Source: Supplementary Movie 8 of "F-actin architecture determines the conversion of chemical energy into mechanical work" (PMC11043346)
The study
The authors enclose purified actin, skeletal muscle myosin II and actin-binding proteins in lipid-coated water-in-oil droplets (no cells), and measure network movement and ATP use together while changing how the actin filaments are organised.

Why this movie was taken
It compares actin nucleators. Arp2/3 makes branched filaments; the formin mDia1 makes linear ones. Five columns, labelled in the frames: without nucleator, Arp2/3 (300 nM), mDia1 (300 nM), Arp2/3:mDia1 = 1:1, and 1:0.1 (total nucleator 300 nM in the mixtures). Actin is 6 µM, myosin 50 nM, profilin 3 µM. Top row: actin (red) and myosin (green), so overlap looks yellow. Bottom row: NADH fluorescence (white) of the droplet; in the coupled assay one NADH is oxidised, losing its fluorescence, for each ADP turned back into ATP, so NADH signal reads out ATP consumed. Spinning-disk confocal for actin and myosin. Printed clock 0 to 20 min, 21 frames, about 1 min apart. Scale bars 10 µm; magnification differs between columns.

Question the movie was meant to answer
How do the actin and myosin distributions and the NADH signal change over time with each nucleator condition, and do the conditions differ?

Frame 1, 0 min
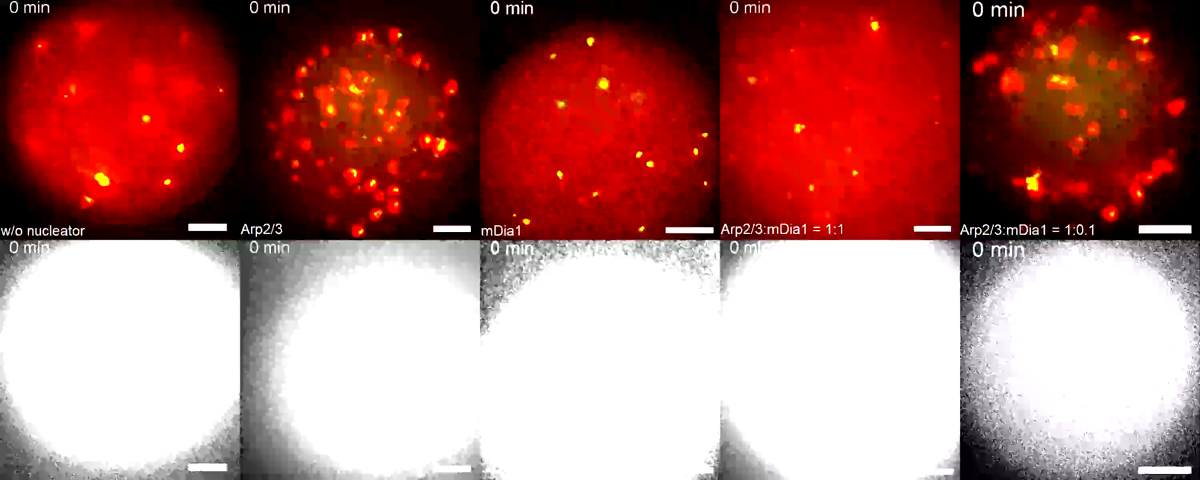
Each droplet is a cell-free contractile system in which actin polymerises into filaments and myosin II, assembled into multi-headed bipolar filaments, pulls on them, spending ATP with each head's cycle. Nucleators set the architecture: Arp2/3 builds branches off existing filaments, while mDia1 starts linear filaments and, from other work, speeds their elongation using profilin-actin (PMC6867828). Because each regenerated ATP costs one NADH, the experiment can ask whether architecture changes both how the network reorganises and how much fuel it burns.

The architectures already differ at clock zero. With Arp2/3 alone or at 1:0.1, actin is gathered into many discrete clusters, many at the droplet periphery, and myosin sits in or beside many of them; a hazy central signal suggests some myosin is still dispersed. Without nucleator, with mDia1, or at 1:1, actin fills the droplet almost evenly and myosin forms only sparse foci that overlap actin. So equal mDia1 appears to override the clustering, whereas a tenth does not. The clustering does not need motors: in myosin-free droplets of the same study, Arp2/3 alone already gathers actin into many small patches, while mDia1 leaves it even. Myosin has probably compacted such patches further here. NADH is abundant in every droplet, but the display is saturated, so early ATP use could go unseen and brightness cannot yet be compared between conditions.

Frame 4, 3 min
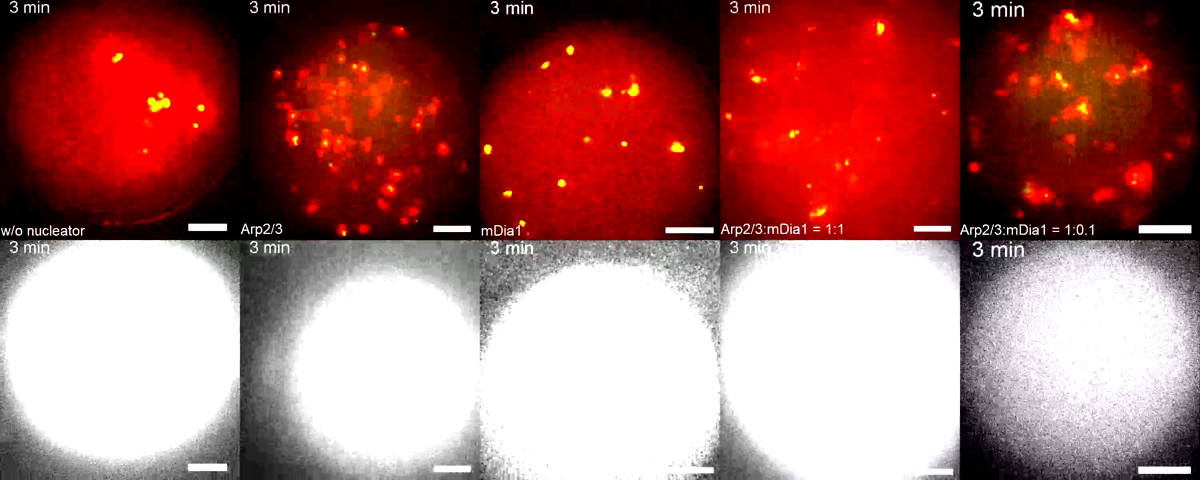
Without nucleator, myosin now contracts the network as a connected whole. Actin that filled the droplet draws to one side by 2 min, leaving a dimmer margin, and several myosin foci collect together inside the dense region by 3 min. Probably the long, sparsely nucleated filaments overlap enough to carry force across the droplet.

With Arp2/3 alone, the clusters rearrange so much each minute that few can be followed from one frame to the next, so they are probably loosely held and may also pass through the focal plane; at 1:0.1, more can be followed as they shift and regroup. Neither droplet forms one mass, as expected if branched patches are poorly connected to each other. With mDia1, actin stays nearly uniform while foci wander. At 1:1, actin also stays nearly even but myosin is still gathering, since existing foci enlarge and new ones appear.

NADH is probably being spent in all five droplets. The out-of-focus glow around each one fades by 3 min, by more than in protein-free droplets of the same study. Only at 1:0.1 does the droplet itself begin to leave saturation, but it started nearest the display limit, so this does not mark it as the fastest consumer.

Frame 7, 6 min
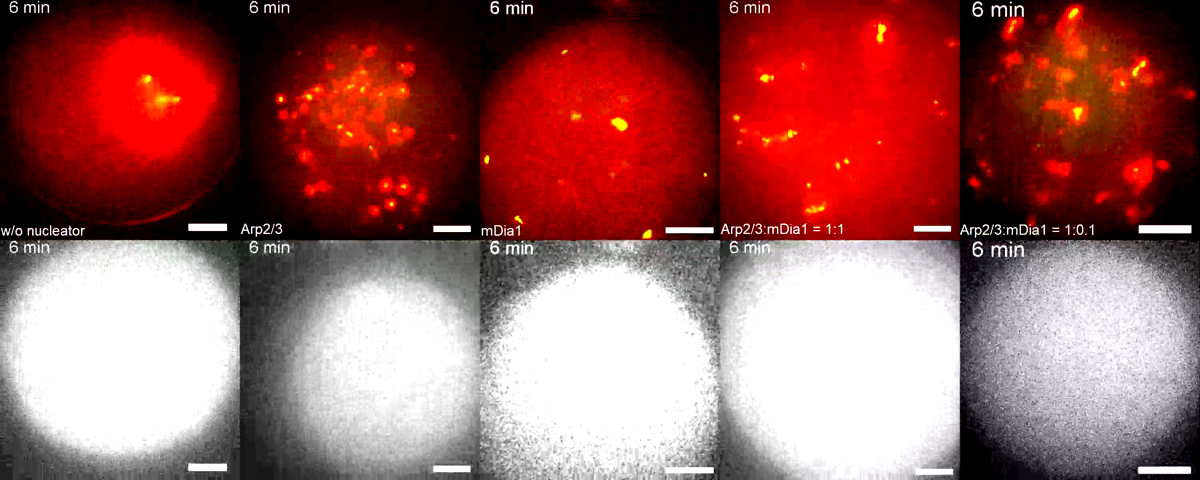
Myosin keeps pulling in every droplet, but architecture sets how far the force carries. Without nucleator, the connected network compacts further into one off-centre mass, and between 4 and 6 min its separate bright foci give way to a small central group with haze around it, consistent with foci being drawn together, though some may have left the focal plane.

With Arp2/3, clusters now crowd into a loose central group while the rest stay near the edge, and the arrangement becomes steady enough to follow. Many are a myosin core in an actin halo, the arrangement expected if motors gather filaments inward. At 1:0.1, some clusters thicken around short myosin streaks, but neither condition yields a single compact mass. With mDia1, two neighbouring foci and a small one between them are replaced at 6 min by one larger focus, suggesting coalescence, although other foci vanish in the same minute and a focal shift may contribute. At 1:1, myosin goes on gathering and some foci line up in a string. Bulk actin stays nearly even in both.

The Arp2/3 droplet now begins to drop out of NADH saturation and 1:0.1 dims further. Without nucleator, with mDia1 and at 1:1 the centres stay saturated, but their edges and surrounding glow keep fading, so those motors are spending ATP too at rates the display hides.

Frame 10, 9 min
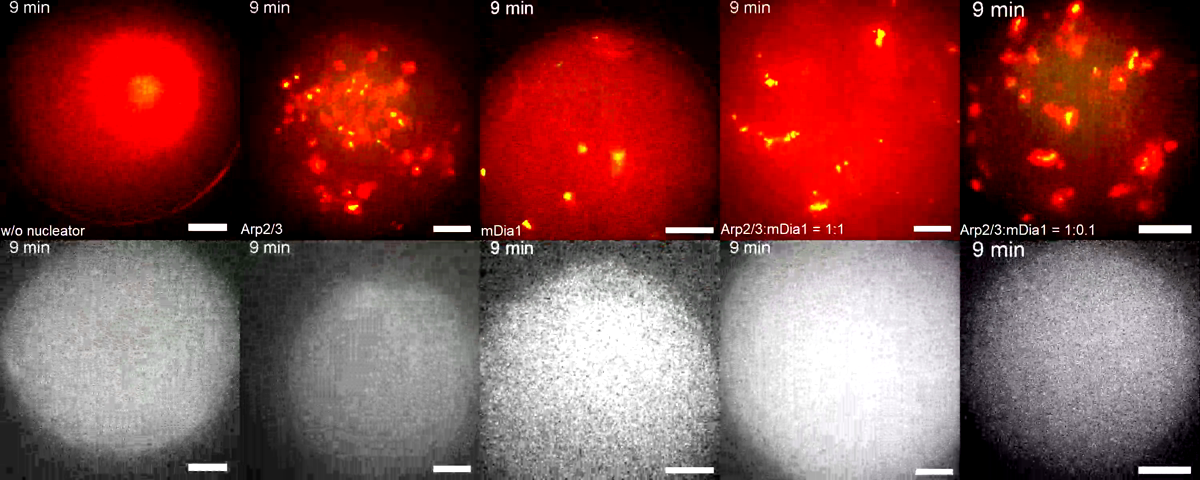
Myosin without nucleator is now clearly burning ATP quickly: NADH goes from saturated at 6 min to light grey by 9 min, a visible fall at least comparable to that with Arp2/3, whose droplet dims to mid-grey but still stands well above its surroundings. mDia1 and 1:1 only begin to leave saturation and stay brighter, while 1:0.1 keeps dimming. Bleaching is unlikely to dominate, because protein-free droplets of the same study keep saturated centres for the full 20 min. Different display levels still prevent a strict ranking of rates.

The un-nucleated network rounds into a compact mass with a diffuse myosin core, and its lopsided shape is lost by 8 min. Tension pulling inward from all sides would produce this, and ATP use evidently continues after most of the bulk contraction. With Arp2/3, clusters settle and some lower ones merge; at 1:0.1 they shift and thicken locally. mDia1 foci rearrange, the large one becoming elongated and more diffuse. At 1:1, foci stop enlarging and move only slightly, mostly inward, so ATP is probably being spent there with little net movement.

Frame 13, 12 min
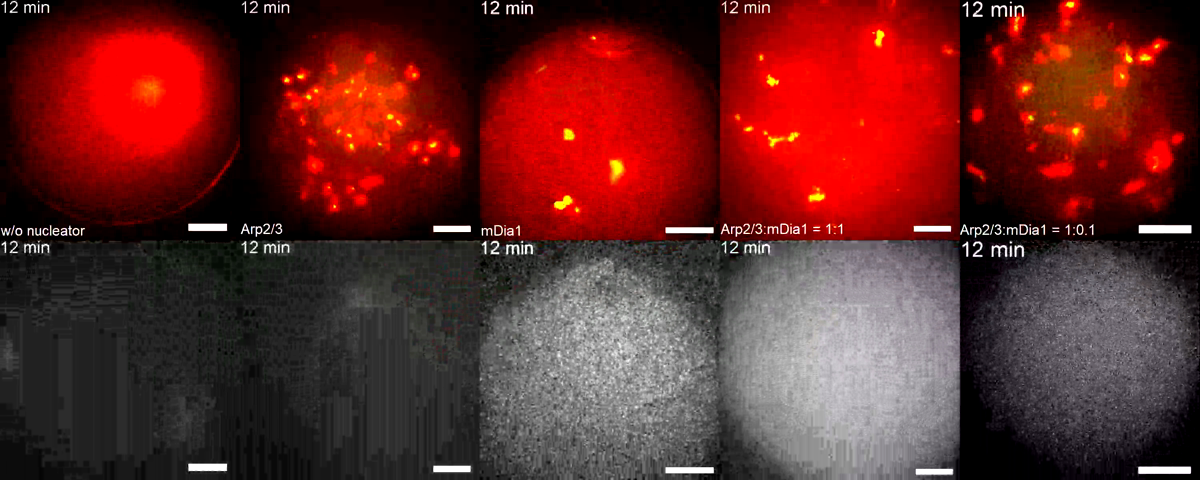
Myosin without nucleator goes on burning ATP although its compact actin mass barely changes. NADH there falls steadily until the droplet almost merges with its surroundings at 12 min. The motors are probably cycling against a network that can shorten little further, so ATP use is uncoupled from visible movement. With Arp2/3, NADH also comes close to background while clusters only shift locally. This marks near-exhaustion of the NADH readout, not necessarily of ATP, so later consumption in these two droplets can hardly be followed.

mDia1 and 1:1 now clearly leave saturation but retain NADH, most strongly at 1:1, consistent with slower use where bulk actin stays nearly even. At 1:0.1 the signal loses almost half its displayed brightness yet remains well visible, so this clustered network has not run out when Arp2/3 alone nearly has.

With mDia1, two lower foci approach and join by 12 min, leaving a small piece beside them, and the large one becomes compact again, showing that linear filaments still transmit force between foci. At 1:1, the main foci creep toward one another and actin brightens between them while the droplet outline holds, so this network contracts too, only slowly. At 1:0.1, clusters still regroup near the periphery.

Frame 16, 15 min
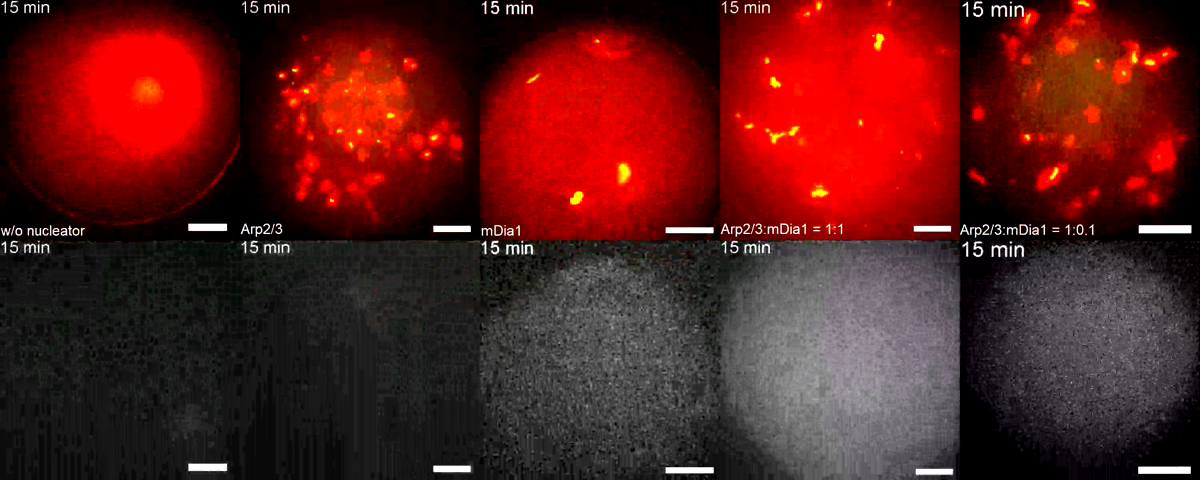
Myosin keeps burning ATP in the mDia1 droplet, where NADH falls at each minute from mid-grey to dark grey, though it still stands above its surroundings. Even bulk actin therefore does not mean idle motors. At 1:1 it dims too but keeps more signal, and at 1:0.1 it changes little. Display levels differ, so these falls still cannot be ranked strictly.

Linear filaments also still carry local force with mDia1. A small myosin focus, left behind by the last merger, moves back against its neighbour by 14 min and is absorbed by 15 min, leaving one compact body. Another focus vanishes between 13 and 14 min without visibly merging, so it probably left the focal plane.

At 1:1, the foci keep creeping inward at a few tenths of a micrometre per minute without merging, and the dense actin region between them widens, so myosin is slowly drawing in a network that stays connected. Without nucleator, the contracted mass holds its shape, and Arp2/3 clusters barely shift. At 1:0.1, peripheral clusters regroup and a myosin streak reappears in one lower actin cluster at 14 min, consistent with continued local gathering.

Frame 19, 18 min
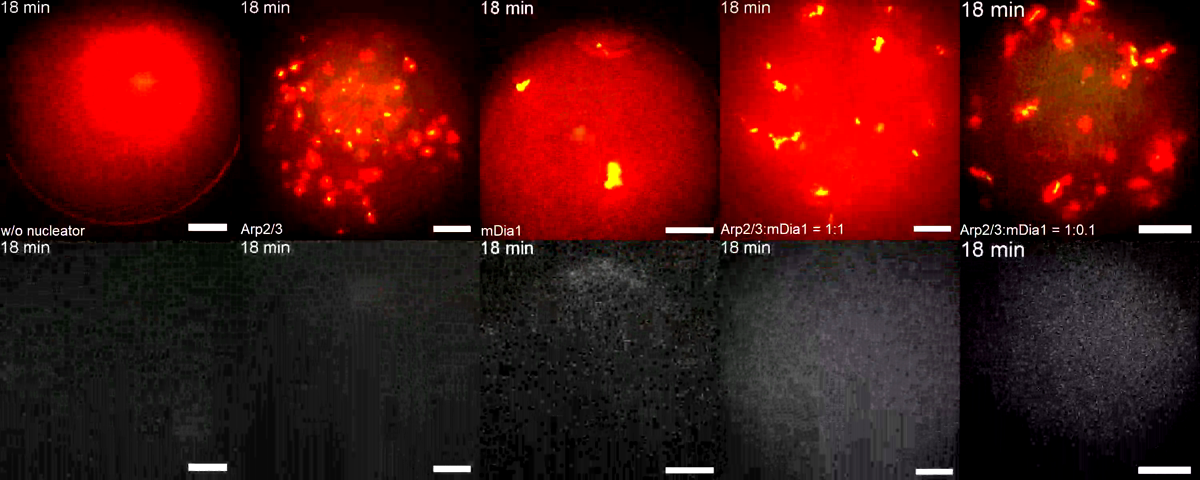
Myosin on mDia1 filaments still pulls strongly enough to merge its largest foci. The lower focus travels about 7 µm in a minute to reach its neighbour by 16 min, and by 17 min the two form one body that persists. This abrupt closure probably reflects linear filaments bridging both foci; in other reconstituted mDia1 networks, actomyosin asters likewise merge slowly under tension (PMC9669029). Near the droplet edge, a second focus appears beside a thin myosin streak at 16 min and joins it by 17 min, while a faint central one appears only at 18 min, perhaps entering the focal plane. NADH here falls almost to background, leaving a weak glow beside an actin-rich patch at the edge.

At 1:1, NADH drops at every minute and the foci go on creeping inward, so ATP is spent on only slow contraction. Its motors are probably working against a network that resists rearrangement. Two new foci also appear in its interior at 16 min, either gathering there or entering the focal plane. NADH at 1:0.1 loses roughly two-fifths of its displayed brightness as clusters shift locally.

Without nucleator the actin mass holds while its myosin core becomes fainter, and Arp2/3 clusters barely rearrange; neither NADH signal remains informative.

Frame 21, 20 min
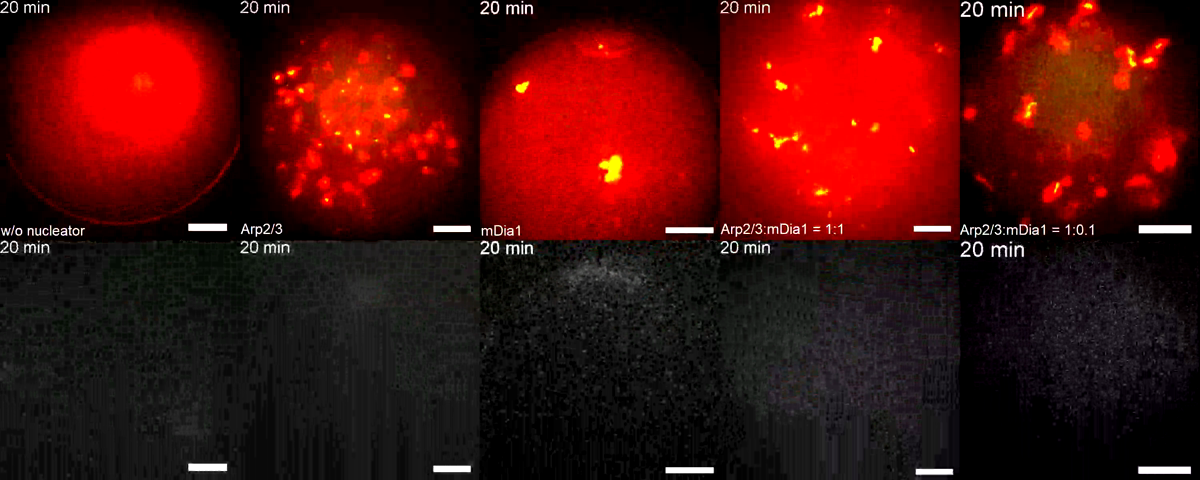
Myosin on mDia1 filaments is still gathering its foci. The faint central focus is gone by 19 min, just as a new lobe appears on the near side of the large body, and by 20 min the two are fused. The focus was probably pulled in over several micrometres within a minute, though it could have left the focal plane while another arrived.

At 1:1, NADH sinks almost to background while the foci shift very little, ending a slow contraction in which the main foci drew about 14% closer together after 5 min, from a mean spacing of roughly 33 to 28 µm. Substantial ATP use there therefore buys little movement, but not none. NADH at 1:0.1 also dims more clearly now, as peripheral clusters shift slightly. The un-nucleated mass and Arp2/3 clusters are essentially settled.

Over the movie, architecture set the form of contraction: one mass without nucleator, separate clusters with Arp2/3 or 1:0.1, nearly even actin with merging foci with mDia1, and slow inward creep of unmerged foci at 1:1. NADH reached background first without nucleator and with Arp2/3, and later with mDia1 and at 1:1. Saturation and unequal display levels prevent measuring rates, although bleaching alone is too slow to explain these losses.

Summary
Myosin II filaments pull on actin in these cell-free droplets and spend ATP with each head's cycle, while nucleators set how far the force carries. Without nucleator, initially even actin drew to one side by 2 min, formed an off-centre mass by 6 min and rounded up by 8 min, as expected of a connected network. With Arp2/3 alone or at 1:0.1, actin was already clustered at 0 min. Clusters shifted, with Arp2/3 crowded toward the centre by 6 min, and sometimes merged, but never formed one mass, probably because branched patches are poorly linked. With mDia1, bulk actin stayed even while myosin foci joined at about 12, 15, 17 and 20 min. At 1:1, foci grew until about 6 min and then crept inward without merging, their mean spacing falling about 14% from 5 to 20 min as actin brightened between them, a slow contraction of the whole network.

NADH came close to background at 12 min without nucleator and with Arp2/3. It neared background by 18 min with mDia1 and by 20 min at 1:1. At 1:0.1 it started lower on the display, fell throughout and remained faintly visible.

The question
The movie answers this partly. Actin and myosin distributions clearly differ: clusters against even actin at 0 min, one mass without nucleator at 6 min, and merging mDia1 foci against slowly converging 1:1 foci from 12 to 20 min. NADH falls in every condition, and by 12 to 13 min it is essentially gone without nucleator and with Arp2/3, yet remains with mDia1, 1:1 and 1:0.1.

A second set of droplets in the same study repeats this grouping: un-nucleated and Arp2/3 droplets lose NADH first, while mDia1, 1:1 and 1:0.1 still hold signal at 20 min. Protein-free droplets keep saturated centres for 20 min and myosin-free ones dim only late and slightly, so myosin probably causes most of the loss and bleaching little. Faster ATP use without nucleator and with Arp2/3 is therefore likely, but rates cannot be read here: early signals are saturated, display levels and droplet sizes differ, and each condition shows one droplet. Contraction does not simply track NADH loss, since Arp2/3 lost it early without forming one mass.

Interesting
1. NADH continues falling after movement slows, without nucleator from 8 to 12 min, and at 1:1 while foci creep only a few tenths of a micrometre per minute. Motors may cycle against stalled or resisting networks. I am fairly confident of the mismatch, less of its cause. In the same study, blebbistatin prevents bulk contraction and leaves NADH bright at 20 min, so the ATP is probably spent by motors. Unsaturated NADH imaging with tracking of filament strain would test how much goes into movement.

2. Equal mDia1 is associated with even actin, whereas 1:0.1 retains Arp2/3-like clusters. Lower Arp2/3 dose is unlikely to explain it, because in the same study 60 nM Arp2/3 alone, less than at 1:1, still forms clusters, although profilin is not listed for those droplets. Formin may compete for actin monomers, helped by profilin, or its linear filaments may bridge branched patches; the mechanism is a guess. Titrate mDia1 at fixed Arp2/3, vary profilin, and image assembly without myosin.

3. Arp2/3 and 1:0.1 both cluster actin, yet 1:0.1 keeps its NADH longer, more clearly in the second set of droplets. A little formin may slow ATP use without undoing the clusters, so cluster form alone does not predict consumption; confidence is moderate. In other reconstituted networks, filament architecture restricts how myosin filaments move (PMC9669029). Compare myosin head engagement in the two clusters, and titrate mDia1 while measuring unsaturated NADH.

